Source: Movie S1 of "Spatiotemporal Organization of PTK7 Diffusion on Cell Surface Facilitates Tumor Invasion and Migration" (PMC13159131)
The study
The authors label PTK7, a receptor-like pseudokinase (a kinase family member without catalytic activity), on living human cells with a fluorescent DNA aptamer. They record single molecules at the cell surface in normal and cancer cell lines and in primary patient cells, and also measure cell behaviour such as migration.

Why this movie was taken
It is a representative raw single-molecule recording, of the kind used for tracking, from PaTu-8988t cells, a pancreatic cancer line derived from a liver metastasis. Cells were incubated with the Sgc8c aptamer carrying the dye Atto647N for 30 min at 4°C, washed and returned to 37°C before imaging. Total internal reflection fluorescence (TIRF) microscopy shows the basal membrane next to the coverslip. Single greyscale panel: bright spots report aptamer-labelled PTK7. No tracks are overlaid (Movie S2 shows the same recording with tracks). 10 frames per second for about 10 s, with the time printed in seconds at top left. Field 44 × 29 µm; no scale bar visible in the frames supplied.

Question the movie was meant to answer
How do individual labelled PTK7 molecules behave on the surface of a living cell over about ten seconds?

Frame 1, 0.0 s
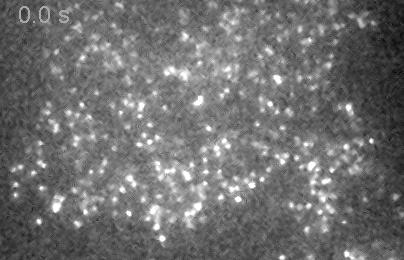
PTK7 spans the plasma membrane once, with seven immunoglobulin-like domains outside and a catalytically dead kinase domain inside. With no enzymatic activity of its own, it is thought to act by assembling partners, and other work links it to Wnt and planar cell polarity signalling, adhesion and migration. How it moves therefore matters: a free receptor should wander by Brownian diffusion, whereas one held by the cortical actin mesh, adhesions, partner proteins or a clathrin-coated pit should be confined or stalled. Sgc8c binds the extracellular part, and labelling in the cold, when endocytosis is largely blocked, tags mainly surface receptors. Rewarming restores membrane dynamics and uptake, so some label may already lie in vesicles just beneath the membrane.

At the start, labelled PTK7 is scattered across the cell's basal membrane as well over a hundred discrete spots, crowded in some patches and sparse in others, and thinning out toward the darker surroundings where the cell footprint probably ends. Many spots are small and similar, as expected for single receptors or very small groups. A few are larger and brighter, and could be clusters, endocytic structures or unresolved neighbours. The fainter, blurred signal may be fast-moving receptors or label farther from the glass. One frame cannot reveal mobility.

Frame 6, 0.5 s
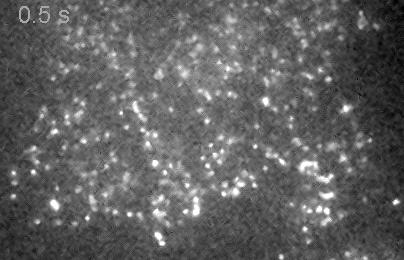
Labelled PTK7 is mobile. Within half a second most of the faint and medium spots have rearranged, many too far for identities to be followed by eye in the crowded areas, as expected for receptors diffusing in a fluid membrane. A minority stay put within less than 0.1 µm while neighbours move past: modest spots at and just inside the left margin, one in the left-central membrane and one in the right lobe. Anchoring to the cortex or partners, or capture in endocytic structures, could explain this, but half a second cannot separate these. Another motionless spot lies in the dark area beyond the right lobe and may be aptamer stuck to glass.

The brightest spots are not the anchored ones. The bright spot near the lower-left margin wanders by about 0.3-0.4 µm and changes shape, one in the central membrane loosens and fades within 0.2 s, and a spot beyond the lower edge resolves into two, so chance overlap probably explains part of the brightness. The short arcs now at lower right may be fast receptors blurred during exposure, or close neighbours. Spots along the lower boundary shuffle without spreading into the dark gap, supporting it as the limit of the cell's footprint. The haze between spots already dims by over a tenth, off the cell too, so some out-of-focus label is probably bleaching.

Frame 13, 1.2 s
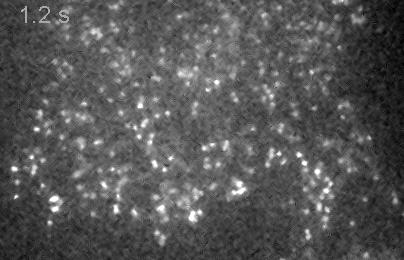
PTK7 now separates more clearly into two behaviours. Most receptors keep exchanging positions, but some sites hold label. In the lower-left central membrane, one bright spot and a fainter neighbour keep their places to within roughly 0.2-0.3 µm over the whole 0.7 s, though the brighter one dims briefly around 0.7 s. A freely diffusing receptor at about 0.1 µm²/s, close to the 0.126 µm²/s measured for resting MET receptors (PMC5586345), would usually have wandered about 0.5 µm, so these are probably held by cortex, adhesions, partners or a coated pit. The fixed spots at and just inside the left margin, in the left-central membrane and in the right lobe hold more tightly still, within less than 0.1 µm since the start.

The bright lower-left spot resolves into two close spots, so it contained at least two labelled units that loosen but stay nearby. A bright spot near the right margin flickers and ends dimmer and diffuse, as expected for passing neighbours rather than one anchored receptor. The lower-right arcs mostly break into separate spots within 0.1-0.2 s, so they were not stable linear assemblies. PTK7 still leaves the dark indentation at the lower boundary almost empty, consistent with diffusion limited by the cell's edge or its area of close contact with the glass. Spots are slightly fewer than at the start, an early sign of label loss.

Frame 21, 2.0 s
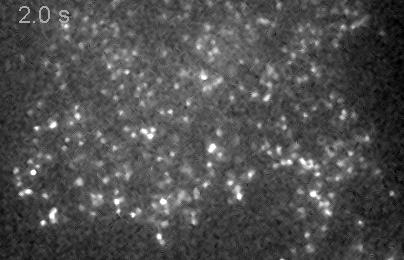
PTK7 receptors meet and part on a timescale of tenths of a second. In the central membrane, about half a dozen spots spread over roughly 2-3 µm draw together after 1.5 s, leaving one bright spot with fainter neighbours. To its left, a loose chain condenses by 1.9 s, then resolves into several close spots. A bright group beside the dark indentation does the reverse, compact at 1.5 s and separated by 1.7 s. Chance crossings at this density could explain such encounters; short-lived trapping in cortical compartments or weak association is possible, but stable complexes are not shown.

Retention varies in length. The bright-and-faint pair in the lower-left central membrane loses its bright member after about 1.4 s, through release or dye blinking or bleaching, and the lower-left pair shifts about 1 µm outward. The fixed labels at and just inside the left margin, in the left-central membrane and in the right lobe stay within less than 0.1 µm, and right of centre a label settles at 1.6 s and stays. The motionless spot in the dark area beyond the right lobe goes out abruptly at 1.6 s, like a single dye bleaching. PTK7 meanwhile keeps lining the indentation without filling it, consistent with a persistent membrane or contact boundary.

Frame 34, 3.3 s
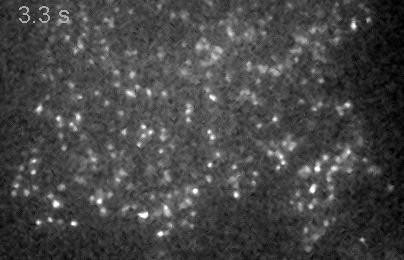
PTK7 keeps mixing, and its bright groupings prove short-lived. The bright central spot formed by 2.0 s loosens into a chain of separate spots by 2.4 s, which favours transient crowding over a stable cluster. The small group to its left behaves differently: spots remain within roughly 2-3 µm through 3.3 s, and while most change places, one position at the group's edge keeps its label within less than 0.1 µm from about 2.1 s. A receptor diffusing at about 0.1 µm²/s would typically spread about 0.7 µm in that time, so ordinary diffusion explains the group but not this member, which is probably held by cortex, a partner or a coated pit.

Near the lower-left margin, a bright spot apparent from 2.6 s shifts about 0.8 µm inward by 3.3 s, so it is not fixed in place; its link to the earlier pair is uncertain. The row over the dark indentation splits into two groups by 2.6 s, yet the interior stays mostly empty. PTK7 therefore forms no fixed line there, although one or two labels near the inner end of the indentation stay in place. About fifteen positions across the membrane hold label throughout this interval, against nearly 300 spots in view. Spots are about a tenth fewer than at 2.0 s and the haze is dimmer, so label is being lost slowly, probably by bleaching.

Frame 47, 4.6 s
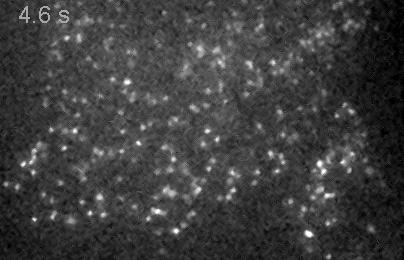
PTK7 gives clear evidence of a local holding site inside otherwise fluid membrane. In the small group left of the central membrane, the surrounding spots draw into one bright spot by 3.7 s, stay compact to 4.0 s and then part. One labelled position nevertheless stays within less than 0.1 µm through 4.6 s, about 2.5 s since it first held, whereas free diffusion at 0.1 µm²/s would typically carry a receptor about 1 µm. One receptor is probably held by cortex, a partner or a coated pit while others pass, although successive visitors could also keep the position occupied. It is not alone: fifteen to twenty positions across the membrane keep their label over this interval, including those at and just inside the left margin and near the inner end of the indentation.

Looser, shorter stalls appear at the left margin from about 3.9 s and in the lower-right lobe from 4.2 s, where bright spots shift only a few tenths of a micrometre up to 4.6 s. In contrast, the bright spot on the lower boundary disperses or fades by 3.7 s. PTK7 still leaves the dark indentation mostly empty. Label loss has slowed: spots are only slightly fewer than at 3.3 s, but clearly fewer than at the start.

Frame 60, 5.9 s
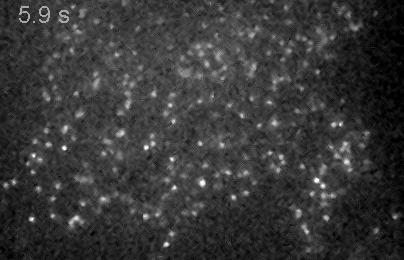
PTK7 holding sites now gain and lose label while receptors around them mix. Just inside the left margin, a label that has not moved by 0.1 µm roughly doubles in brightness between about 4.5 and 5.1 s and stays bright, probably because a second labelled receptor joined the same site, although a change in the dye is possible. At the left margin, another fixed label drops to about half its brightness at 4.7 s and stays put, as if one of two dyes bleached or left. The held position left of the central membrane goes dark at 5.0 s after nearly 3 s, through release or bleaching. The bright left-margin stall drifts off by about 0.7 µm and dims, and the bright lower-right spot has dispersed by 4.8 s, so those stalls were brief. Left of the central membrane, a bright spot shifts about 1 µm overall, within the range of ordinary diffusion. A companion distinguishable from about 5.0 s comes from about 1.3 to 0.8 µm away without merging; proximity alone does not show binding.

Along the lower border, PTK7 lines up into short rows by 5.2 s, and one beside the dark indentation thins to two spots pointing outward. Receptors on narrow edge extensions, such as retraction fibres, could do this, but the membrane is unlabelled. Isolated spots beyond the lower-right lobe linger, shifting as they do so, so they are not simply aptamer stuck to glass.

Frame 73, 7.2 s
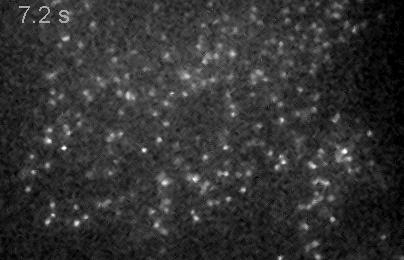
PTK7 now shows sustained retention and brief encounter side by side. Just inside the left margin, the label that brightened earlier stays bright within less than 0.1 µm through all 1.3 s while nearby receptors move around it, and nearly twenty other positions, including several near the inner end of the dark indentation, also hold label. That continuity favours tethered receptors or small groups over a succession of visitors, but not which tether: cortex, partner or coated pit. By contrast, the two neighbouring receptors left of the central membrane draw close enough to blur together at 6.6 s, then separate to about 2 µm by 7.2 s, so they form no lasting complex.

PTK7 keeps reappearing in the two outward-pointing rows flanking the dark indentation, with spots changing position inside each row. Steps across the rows are about as large as steps along them over this interval, roughly 0.2 µm each way, so the rows probably mark narrow lobes of membrane, and one-dimensional channelling along a fibre is not shown. Beyond the lower-right lobe, one isolated spot shifts about 1 µm and another is lost, which argues against glass-bound aptamer there.

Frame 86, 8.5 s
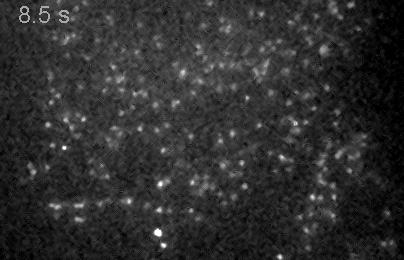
PTK7 gathers far out on one of the outward-pointing rows beside the dark indentation. Two close spots present there by 7.8 s blur into one very bright spot by 8.1 s, which elongates at 8.3 s and is compact again at 8.5 s, with a dimmer companion about 1.5 µm farther out. The bright position shifts only about 0.3-0.4 µm after 8.1 s, so several receptors probably meet and linger in a narrow extension or near its end. Closer contact with the glass could add brightness, and binding is not shown.

Along the lower-left border, PTK7 realigns into a row about 8 µm long, with several spots stretched along it. Receptors collecting at the cell's edge or on a fold would look like this; their frame-to-frame steps are as large across the row as along it, so guidance along a fibre is not shown.

The bright label just inside the left margin stays within less than 0.1 µm, extending its probable tethering, as do about fifteen other positions. Another nearly fixed spot, isolated in the dark gap, could instead be aptamer stuck to glass. Bright label in the right lobe shifts by about 1 µm but stays bright until 8.0 s, then disperses within 0.1 s.

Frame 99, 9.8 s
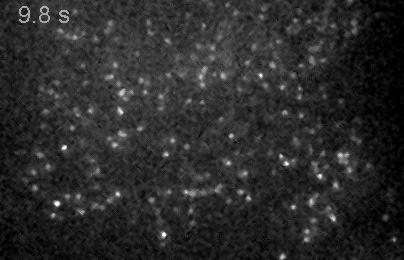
PTK7 at the edge keeps gathering and separating, which favours transient crowding in narrow or curved membrane over durable clusters. The very bright spot on the outward-pointing row resolves by 8.7 s into two positions, making a line of three with its companion over about 1.8 µm. These blur together at 8.9 s and end as one main bright spot. Steps along the two projecting rows are now larger than steps across them, which supports narrow extensions such as retraction fibres, though the samples are small. Loss of label by bleaching or departure is also possible.

At the outer end of the lower-left row, close spots likewise merge into a bright, elongated patch from 9.2 to 9.6 s, then dim to a compact spot by 9.8 s. By 9.6 s receptors line much of the lower border, across the bases of the projections, probably tracing the cell's edge.

The label just inside the left margin still stays within less than 0.1 µm, while one in the lower-right lobe stalls for about 0.5 s. The label that settled right of centre at 1.6 s disappears in one step at 9.3 s, as a single dye would. Ten seconds therefore show mostly mobile PTK7, brief encounters and a small retained minority, under a tenth of the spots in view. Spots have fallen by about 40% since the start while held spots keep their sharpness, so bleaching is more likely than focus drift.

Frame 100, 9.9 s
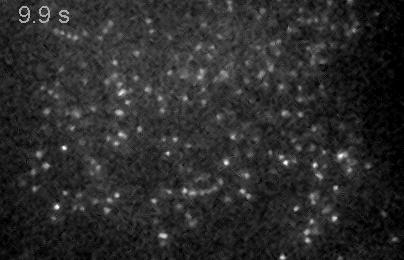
PTK7 does nothing new in this last 0.1 s, but one frame step is short enough to match many receptors by eye. Several distinct spots move roughly 0.1-0.4 µm, including the bright one at the outer end of the lower-left row, which shifts about 0.4 µm. Diffusion at about 0.1-0.15 µm²/s would typically give 0.20-0.25 µm, so steps of this size fit ordinary Brownian movement. The bright label just inside the left margin again moves less than 0.1 µm. A single small step proves little, but added to its ten-second record it supports tethering.

The bright spot on the outward-pointing row widens and dims slightly, probably close receptors shifting apart, while PTK7 still lines the border at the bases of the projections.

The label lost since the start does not by itself reveal uptake: bleaching removes spots whether or not a receptor is internalised, and newly internalised receptors just under the membrane would still be lit, so uptake is neither shown nor excluded.

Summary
PTK7 is a catalytically inactive receptor thought to act through partners, so how it moves limits whom it meets. On this PaTu-8988t cell, most labelled PTK7 moved continuously in the basal membrane. Spots rearranged within 0.5 s; matched spots had a median step of about 0.2 µm per 0.1 s and spread nearly linearly with time, equivalent to roughly 0.15 µm²/s. Groups gathered and parted within tenths of a second: a bright central spot formed by 2.0 s and loosened by 2.4 s. A minority stayed put: about eighteen positions held label for 4 s or more, mostly within 0.03-0.06 µm, and about six did so for essentially the whole recording, including one just inside the left margin that doubled in brightness near 5 s. Receptors repeatedly lined the lower border and projecting rows, with a bright gathering at 8.1-8.5 s, while the dark indentation stayed mostly empty.

Label fell throughout, fastest in the first 2 s: spots dropped by about 40% and the haze by more than half. Held spots stayed sharp and mostly as bright, and some vanished in one step, so dye bleaching is likely and focus drift or display scaling is not. Aptamer release or uptake could contribute.

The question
Largely answered for this cell. Individual labelled PTK7 molecules are mostly mobile, meet others briefly, and a small share, under a tenth of spots at any moment, stay in place. The frames from 0.0 to 0.5 s and 9.8 to 9.9 s show the mobility; those from 1.5 to 2.4 s and 6.6 to 7.2 s show encounters that come apart; the left-margin labels are held from 0.0 to 9.9 s. The apparent diffusion resembles that of resting MET, which also has free, confined and immobile states (PMC5586345). The movie does not give reliable fractions for each state or the cause of retention. Crowding, blinking and bleaching break identities, and a spot may contain more than one receptor. Tracks over many cells are needed to separate free, confined and directed movement.

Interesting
1. Positions that hold PTK7 for 4-10 s are far steadier than free diffusion allows. Cortex, a partner or a coated pit could tether them. Aptamer stuck to glass is less likely, because all eighteen lie within the footprint and motionless spots in the dark surroundings lasted about 2 s at most, but it is not excluded. Confidence: high in immobility, low in cause. Test with clathrin or adhesion markers, actin disruption, and scrambled aptamer or PTK7-knockout cells.

2. PTK7 returns to projecting rows beside the indentation (0.0, 2.0, 8.5, 9.9 s) and lines the border. Retraction fibres or folded edges could channel diffusion and promote encounters, relevant to migration. Steps were larger along than across both rows only in the last 1.3 s. Confidence: moderate in the rows, low in channelling. Test with a membrane dye and an inert membrane protein.

3. Bright gatherings repeatedly form and dissolve. Most are probably chance overlaps, but weak association could prolong some. Confidence: high in transience, low in association. Test with two-colour labelling at lower density, comparing encounter lifetimes with simulated free diffusion.

